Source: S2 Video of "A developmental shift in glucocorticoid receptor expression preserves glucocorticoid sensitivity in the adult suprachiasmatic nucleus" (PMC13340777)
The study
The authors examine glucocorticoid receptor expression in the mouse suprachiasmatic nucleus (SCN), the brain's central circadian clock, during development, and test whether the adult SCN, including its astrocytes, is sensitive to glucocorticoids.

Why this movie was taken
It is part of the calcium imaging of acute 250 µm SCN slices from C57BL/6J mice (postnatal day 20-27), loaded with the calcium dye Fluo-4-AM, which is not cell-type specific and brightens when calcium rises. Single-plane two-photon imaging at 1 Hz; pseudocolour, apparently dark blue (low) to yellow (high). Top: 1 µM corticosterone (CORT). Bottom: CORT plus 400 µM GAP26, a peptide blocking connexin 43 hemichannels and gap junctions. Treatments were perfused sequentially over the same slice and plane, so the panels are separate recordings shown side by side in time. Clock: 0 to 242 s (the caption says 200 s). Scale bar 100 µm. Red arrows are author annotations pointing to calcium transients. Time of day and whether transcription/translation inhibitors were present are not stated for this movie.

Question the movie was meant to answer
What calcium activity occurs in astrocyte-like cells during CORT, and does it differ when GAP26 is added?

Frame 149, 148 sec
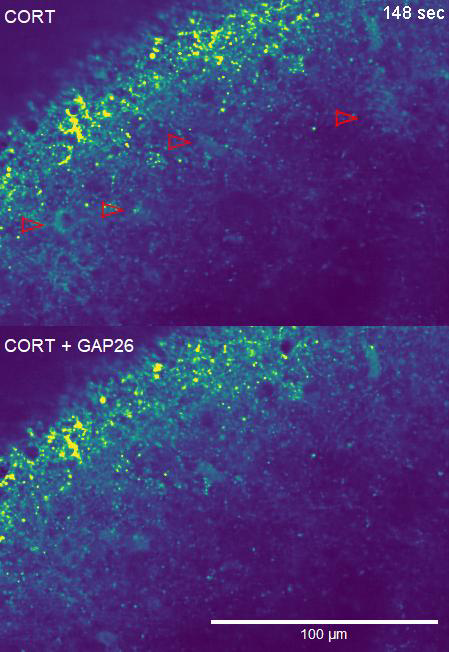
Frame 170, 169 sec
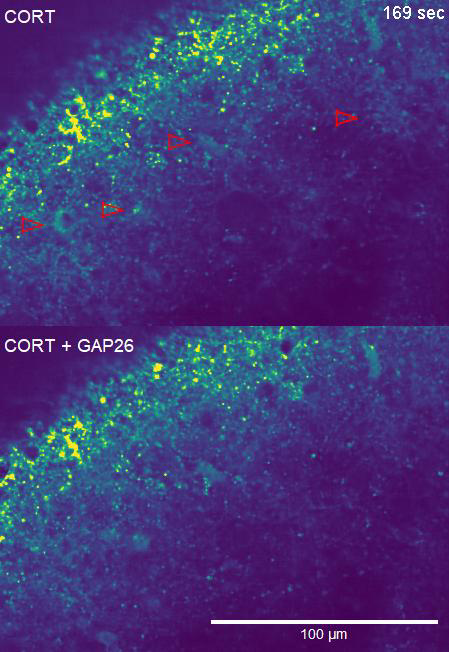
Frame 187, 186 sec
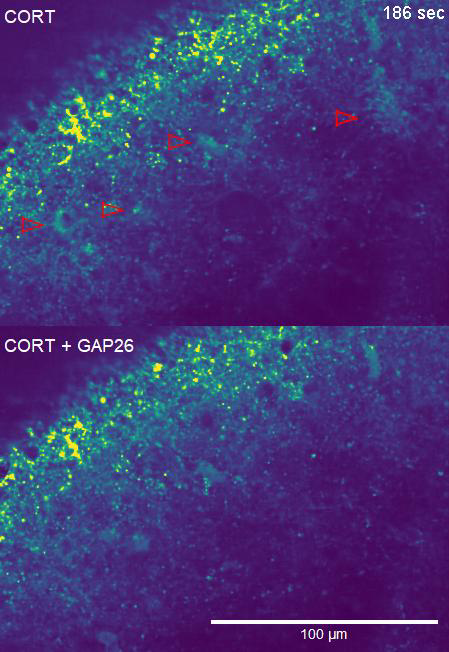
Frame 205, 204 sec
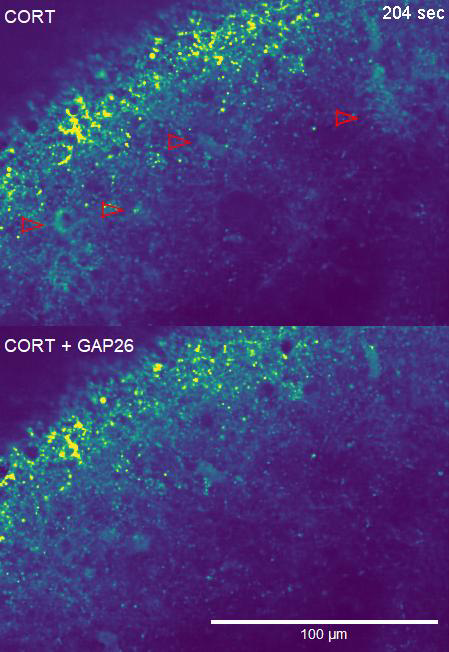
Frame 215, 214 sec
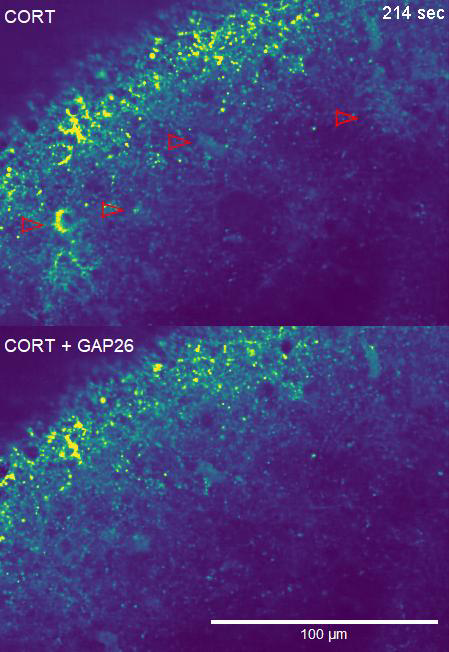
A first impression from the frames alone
Calcium runs from processes to the ring-like body twice, failing at the body once and succeeding once. Seen: near 152-157 s the far processes rise first, then the thicker branch near the ring, and the ring responds only weakly. At about 201-214 s the same order recurs, and the ring becomes very bright at 213-214 s. The two trials share one path but differ in outcome, as expected if enough of the arbor must be active before the body joins. Known: a soma-recruitment threshold has been described in cortical astrocytes (cited in note 10). Inference: a similar rule may operate in SCN astrocytes. Two events in one cell cannot establish a threshold.

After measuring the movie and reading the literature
Calcium reached the ring-like body only once
In one astrocyte-like cell of the mouse brain clock, two slow calcium waves began in the same fine branches, but only the second, which also lit another branch leading towards a ring-shaped body, was followed by that body lighting up strongly.

The test that matters, whether the ring-like body belongs to this arbor and answers to how much of it is active, cannot be run on these files. The one other recording, S1 Video, showed the soma leading most of its processes. What follows concerns one cell and two events.

In both events the arbor rose before the ring, by about seven seconds. In the first, the distal tuft reached half-height at clock 148.4, the left branch at 150.8 and its top at 151.7; the ring rose only 8-13 grey levels on average. In the second, the tuft rose at 203, the left branch at 207, the right branch at 208, a bead at about 209 and the ring at 210, by 89 levels. Drift was nil. The order and contrasting outcome are therefore confirmed.

The claim of one shared path is not. Nearly all of the first event lies within the second, but only 53-69% of the second was active in the first; the right branch and bead were the main addition. Area, route and earlier bead and ring calcium all changed together.

Several measurements go against simple spread into a soma. The ring flickers at 137 s without the arbor. In the second event it brightens all round at once, not from the bead side. In the first, faint right-branch and bead signals precede the left-branch top. The bead is active before the second wave, and distant patches are active near both events. The ring is a one-sided crescent round a dark centre, which persists in the GAP26 panel, whereas the S1 soma fills solidly. It may be this cell's soma, another cell, or a process wrapped round something unstained.

Fig 6f probably plots this arbor as its upper CORT trace, since peak times match at a constant ratio. Neither the passages read nor Fig 6, S11 Fig and the reviewer responses analyse order within a cell.

The nearest paper opened reports inward spread with failures at the soma in hippocampal astrocytes; another gives a 23% arbor threshold in cortex. Fluo-4 itself can induce slow SCN spikes. What is left is one possible SCN example of a known behaviour, with one weak and one strong response. I put ordinary conditional spread at about 45%. No threshold or cause is shown.

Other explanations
1. Ring is another cell or structure (neuron, or glial process round a vessel or unstained cell), about 25%. For: dark centre, one-sided crescent, while the S1 soma fills solidly; the dark centre persists in the GAP26 panel; lone flicker at 137 s. Against: a dye-poor nucleus would look alike.

2. Out-of-plane route or soma first, about 15%. For: simultaneous ring rise; single 1 um plane at 1 Hz. Against: in-plane arbor leads by about 7 s twice.

3. Common input or tissue-wide activity setting both arbor and ring, about 10%. For: two neighbouring active patches about 160-180 um away (centre distance, inference from a check coordinates) peak at 150 and 204 s, and 159 and 203 s, near both events. Against: two other active bodies peak at 186, and at 117 and 175 s, not with them.

4. Dye-induced activity: Fluo-4 is reported to cause SCN calcium spikes, 81 of 106 SR101-checked active cells being neurons (PMC2835761). As sole account about 3%; the arborised form favours glia.

5. Drift, clipping or compression, under 2%: drift nil, at most 4% of the ring box clipped.

Branch route against total area is a question inside the best explanation; two events cannot separate them.

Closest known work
NEAREST: PMC11089000 (opened in passages): hippocampal astrocytes in awake mice; distal-to-soma spread over seconds, with some events decaying and failing to activate the cell body, and the spread confirmed in 3D. Same: order, time scale, occasional failure. Differs: region, slice against awake, arousal gating, GCaMP.

PMC11649242 (opened in passages): mouse cortical astrocytes, arbor first, soma active above 22.6% of domains (995 astrocytes, R2 0.42).

PMC7029187 (opened in passages): GCaMP6 in SCN astrocytes, soma and non-soma scored separately; no spread order in the passages read.

PMC2835761 (opened in passages): Fluo-4 induces SCN spikes.

PMC10278990 (abstract only): distal processes first, then somata.

LEFT AS NEW: one possible SCN example, one weak and one strong ring response in one cell, ring identity unproven. Not found in four searches on SCN or spread, which cover open papers only.

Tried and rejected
Identical path in both events: rejected. Front through the ring from the bead side: not seen. Drift, repeats, brightness change: rejected. E1 as a third trial: unusable, onset missing; its ring value (+13) fits B's decay at about the same distal level (+12 to +31). Nuclear filling as a soma marker: inconclusive, centre rises +23 with the ring, which blur could give. GAP26 panel as control: same plane, but no event to test. Other cells in the CORT panel: timing measured, but none gave a separable arbor and soma to repeat the order test.

